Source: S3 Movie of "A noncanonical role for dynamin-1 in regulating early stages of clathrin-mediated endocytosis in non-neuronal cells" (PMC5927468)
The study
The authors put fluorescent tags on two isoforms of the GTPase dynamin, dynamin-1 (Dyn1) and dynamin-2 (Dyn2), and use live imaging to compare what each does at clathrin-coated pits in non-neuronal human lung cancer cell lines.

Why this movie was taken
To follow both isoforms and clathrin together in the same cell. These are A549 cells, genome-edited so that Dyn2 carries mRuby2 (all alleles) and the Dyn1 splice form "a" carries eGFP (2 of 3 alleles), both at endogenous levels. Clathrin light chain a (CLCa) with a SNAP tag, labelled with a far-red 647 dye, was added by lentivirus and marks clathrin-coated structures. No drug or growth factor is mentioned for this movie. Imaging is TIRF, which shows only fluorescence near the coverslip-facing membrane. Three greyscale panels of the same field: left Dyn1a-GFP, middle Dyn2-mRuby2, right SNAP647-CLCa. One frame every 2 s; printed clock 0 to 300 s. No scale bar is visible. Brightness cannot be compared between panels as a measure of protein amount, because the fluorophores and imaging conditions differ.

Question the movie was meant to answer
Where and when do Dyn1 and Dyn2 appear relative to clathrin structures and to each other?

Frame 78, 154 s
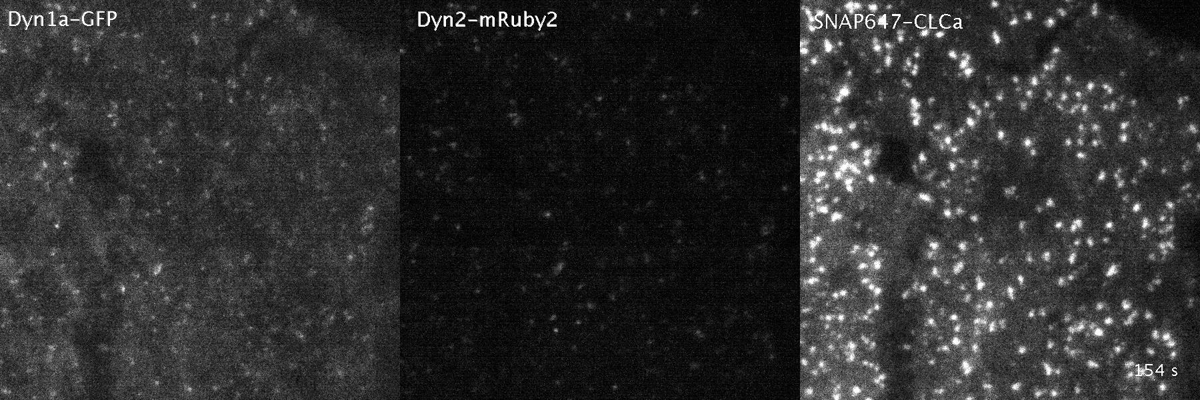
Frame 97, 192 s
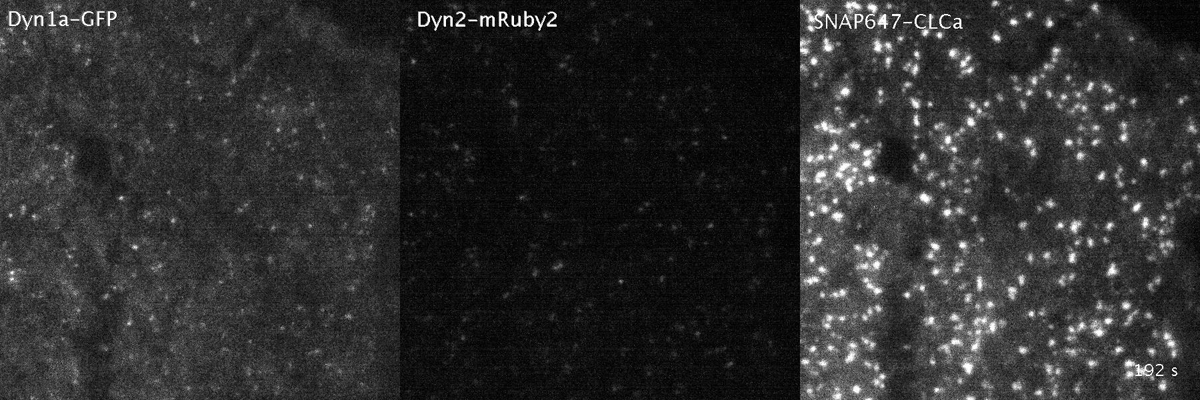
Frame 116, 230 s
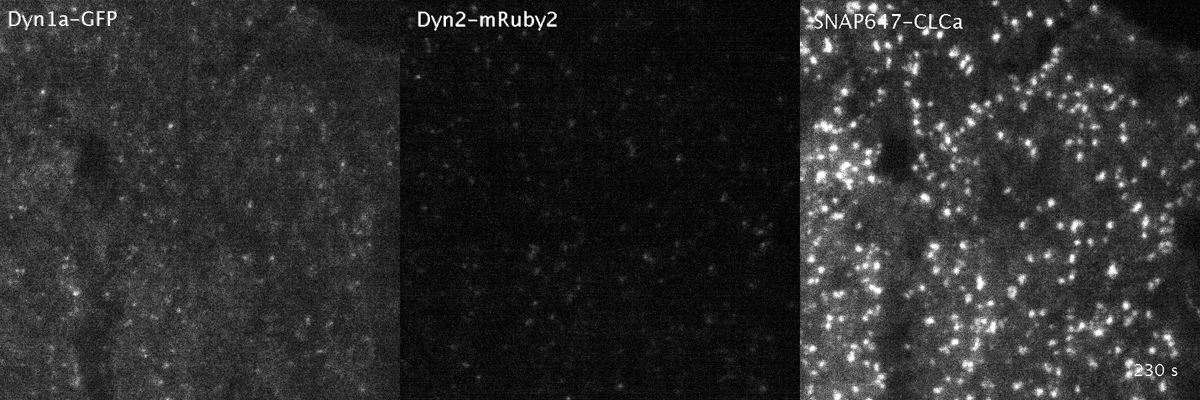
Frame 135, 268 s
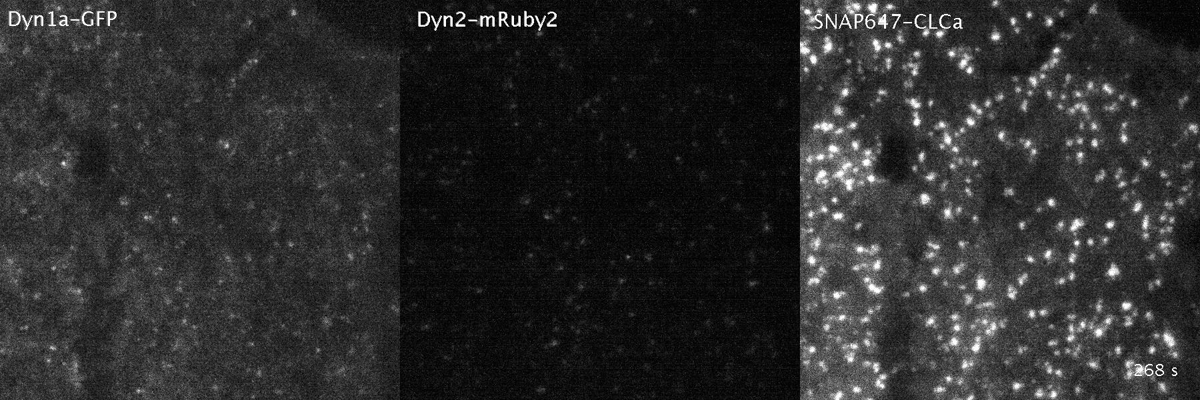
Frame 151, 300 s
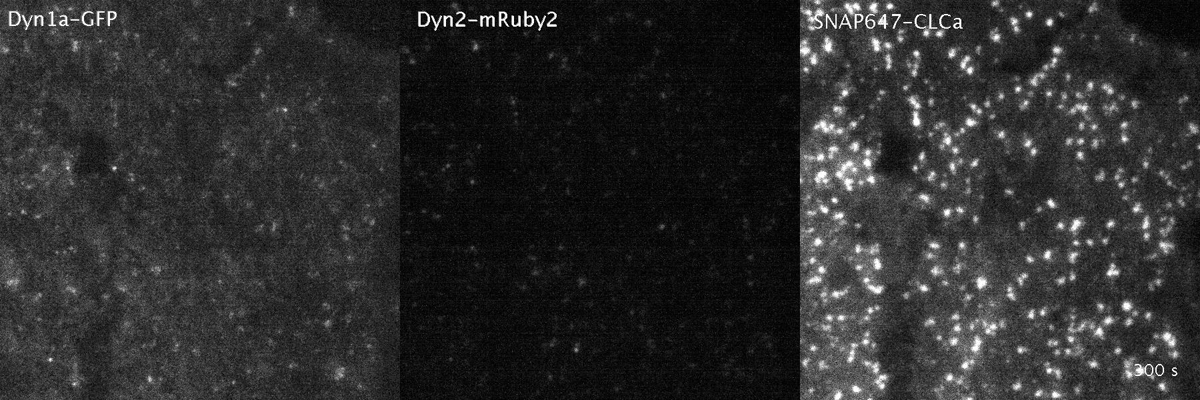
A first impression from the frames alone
Dyn1a stays at one point for over a minute, spreads into a row, then rebrightens at the original point. Seen: in sampled frames from 188 to 248 s, Dyn1a sits at the same point. It is a short row at 256 s, and a single bright spot is back at the original point at 264 s, much weaker by 268 s. The notes say it spread and largely faded, so the 264 s return is a correction. By the notes, Dyn2 surged only from about 240 s and CLCa barely changed. Known: productive dynamin bursts usually last seconds to tens of seconds. Inference: Dyn1a may be held here in an exchanging, pre-scission state until Dyn2 arrives, followed by a second bout; or adjoining pits on one plaque fire in sequence.

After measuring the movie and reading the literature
One dynamin lingers at one clathrin patch
At one of 375 dynamin-1 sites in one cell, dynamin-1 stayed bright for about 50 seconds while dynamin-2 stayed low and then surged, but this order was no more common across the cell than its time-reversed version, and the apparent "row" included a separate neighbouring pit.

Dynamin pinches clathrin-coated vesicles from the membrane and usually appears as a brief burst. The first reader saw dynamin-1 (Dyn1a) stay at one point for over a minute, spread into a row and return, with dynamin-2 (Dyn2) surging late.

The tests that matter most came out against a general story. If Dyn1a waits for Dyn2, a Dyn1a plateau should precede Dyn2 bursts more often than follow them. It precedes 3 of 294 bursts and, with time reversed, 4 of 294 (p = 1.0). Correlation over 375 sites peaks at zero lag, and in 110 bursts the phases before and after do not differ between isoforms (p = 0.36). FRAP, a scission assay and knockdown, which the 'exchanging, pre-scission state' needs, cannot be done on a movie. The other two movies lack usable Dyn1a or contain only Dyn2.

What is seen, at 1 of 375 sites in one cell: from 200 to 248 s one Dyn1a spot keeps its position to about half a pixel, far above noise, while Dyn2 is about four times lower than proportional until it surges at 240-248 s. Drift, saturation and bleaching do not explain this. The bright phase is about 50 s; a weaker elevation lasts 124 s, the longest in the field. Clathrin was steady by then, having doubled in the preceding minute or so.

The 'row' at 256 s is not simply one spot spreading. It combines the fading original, a short tail in both isoforms, and a spot 17 pixels away with its own clathrin and earlier dynamin episodes. The 'return' at 264 s is modest. Its centre lies 1-3 pixels from the burst, but ordinary Dyn1a spots wander as far: 44-72 of 107 control pairs for Dyn1a, 7-17 for Dyn2. Whether it is the same pit or a neighbour is undecided.

The clathrin is an elongated patch that fits two or three spots much better than one and survives the burst. The simplest account is that the two isoforms fluctuate independently on a persistent patch, and this was the most striking instance. Weak co-assembly of the isoforms in the paper fits this. The paper reports fluctuations, late joint bursts and a 9% 'Dyn1 only' class, not this sequence. The nearest paper, PMC3323523, already shows early Dyn1 flickering and repeated scission at one structure. What remains new is a single two-isoform trace.

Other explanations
1. Dyn1a waits for Dyn2 as a general sequence. Against: 3 of 294 forward versus 4 of 294 reversed; correlation over 375 sites peaks at zero lag (0.445), with no Dyn1a lead (0.339 at +4 s, 0.356 at -4 s); pre/post asymmetry does not differ between isoforms in 110 bursts (p = 0.36). Earlier count pointing weakly for it: 6 of 118 before versus 3 of 118 after, superseded by the larger test. About 3%.

2. Such holding happens at this site only. For: Dyn2 9.9 versus 38-45 expected. Against: n = 1, chosen as an extreme; exchange and scission not measured. About 10%.

3. Dyn2 dim or bleached. Against: the same pixels reach 66 within 20 s; site-mean Dyn2 falls only 4.2 to 3.7 over the second half. About 5% .

4. Several short Dyn1a events on pits closer than about 1 px. For: multi-lobed clathrin; plateau frame-to-frame sd 10.0 versus 9.1 in 10 other bright windows. Against: fixed centre, width 1.6-1.7 px versus 2.0 in the burst. Not excluded; about 30%, overlapping the best explanation.

5. Tail at 250-256 s is a departing vesicle. For: both isoforms appear there. Against: no clear clathrin loss or moving clathrin spot. About 20% for the tail.

6. Drift, focus or hot pixel. Against: drift at most 0.1 px; isoforms vary independently. Under 3%.

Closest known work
Nearest: PMC3323523 (opened, passages): overexpressed Dyn1-mCherry in NIH-3T3; low-amplitude Dyn1 flickering before scission, persistence after non-terminal scission, several scissions per structure. Same: prolonged Dyn1 and reuse of one structure. Differs: scission measured; isoforms not imaged together. 

PMC5927468 (source, opened): same movie; fluctuations, late joint bursts, Dyn1-only class. 

PMC3062526 (opened, passages): scission hot spots, about 50% non-terminal events, Dyn1 flicker; Dyn2 signature very similar to Dyn1. 

PMC2409078 (opened, passages): near-identical Dyn1 and Dyn2 bursts in PC12, separate transfections. 

PMC11094030 (opened, passages): Dyn1 nanoclusters and recurrent hotspots; Dyn1aa clusters average about 6 s; other cells and method. 

PMC2731173 (not opened, abstract only): pits versus plaques. 

Left as new: one isoform-resolved trace of endogenous Dyn1a high with Dyn2 low, then a joint burst.

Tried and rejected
Went against my own first reading: (a) that the 264 s spot is displaced from the original point; controls at 47 sites move as much, so withdrawn. Bootstrap sd understated this ordinary wandering. (b) That this site shows a directed Dyn1a-first order; time reversal gives as many cases. (c) (18,77) as a second example; it is not among the 3 passing the plateau test.

General Dyn1a lead: none by correlation (375 sites) or burst alignment; the same measure recovers the joint burst and ranks this site 5 of 118. Long Dyn1a runs: 24 runs of 50 s or more; nearly all carry Dyn2 means of 8-23; (74,370), mean 4.4, is Dyn2-poor but has no surge. S2: 45 weak detections, some fixed without clathrin, probably hot pixels. S1: Dyn2 runs of 30 frames or more at 301 of 673 sites, so long dwell is not special to Dyn1, with possible static pixels included. A check returned nothing and was rerun smaller as a check.

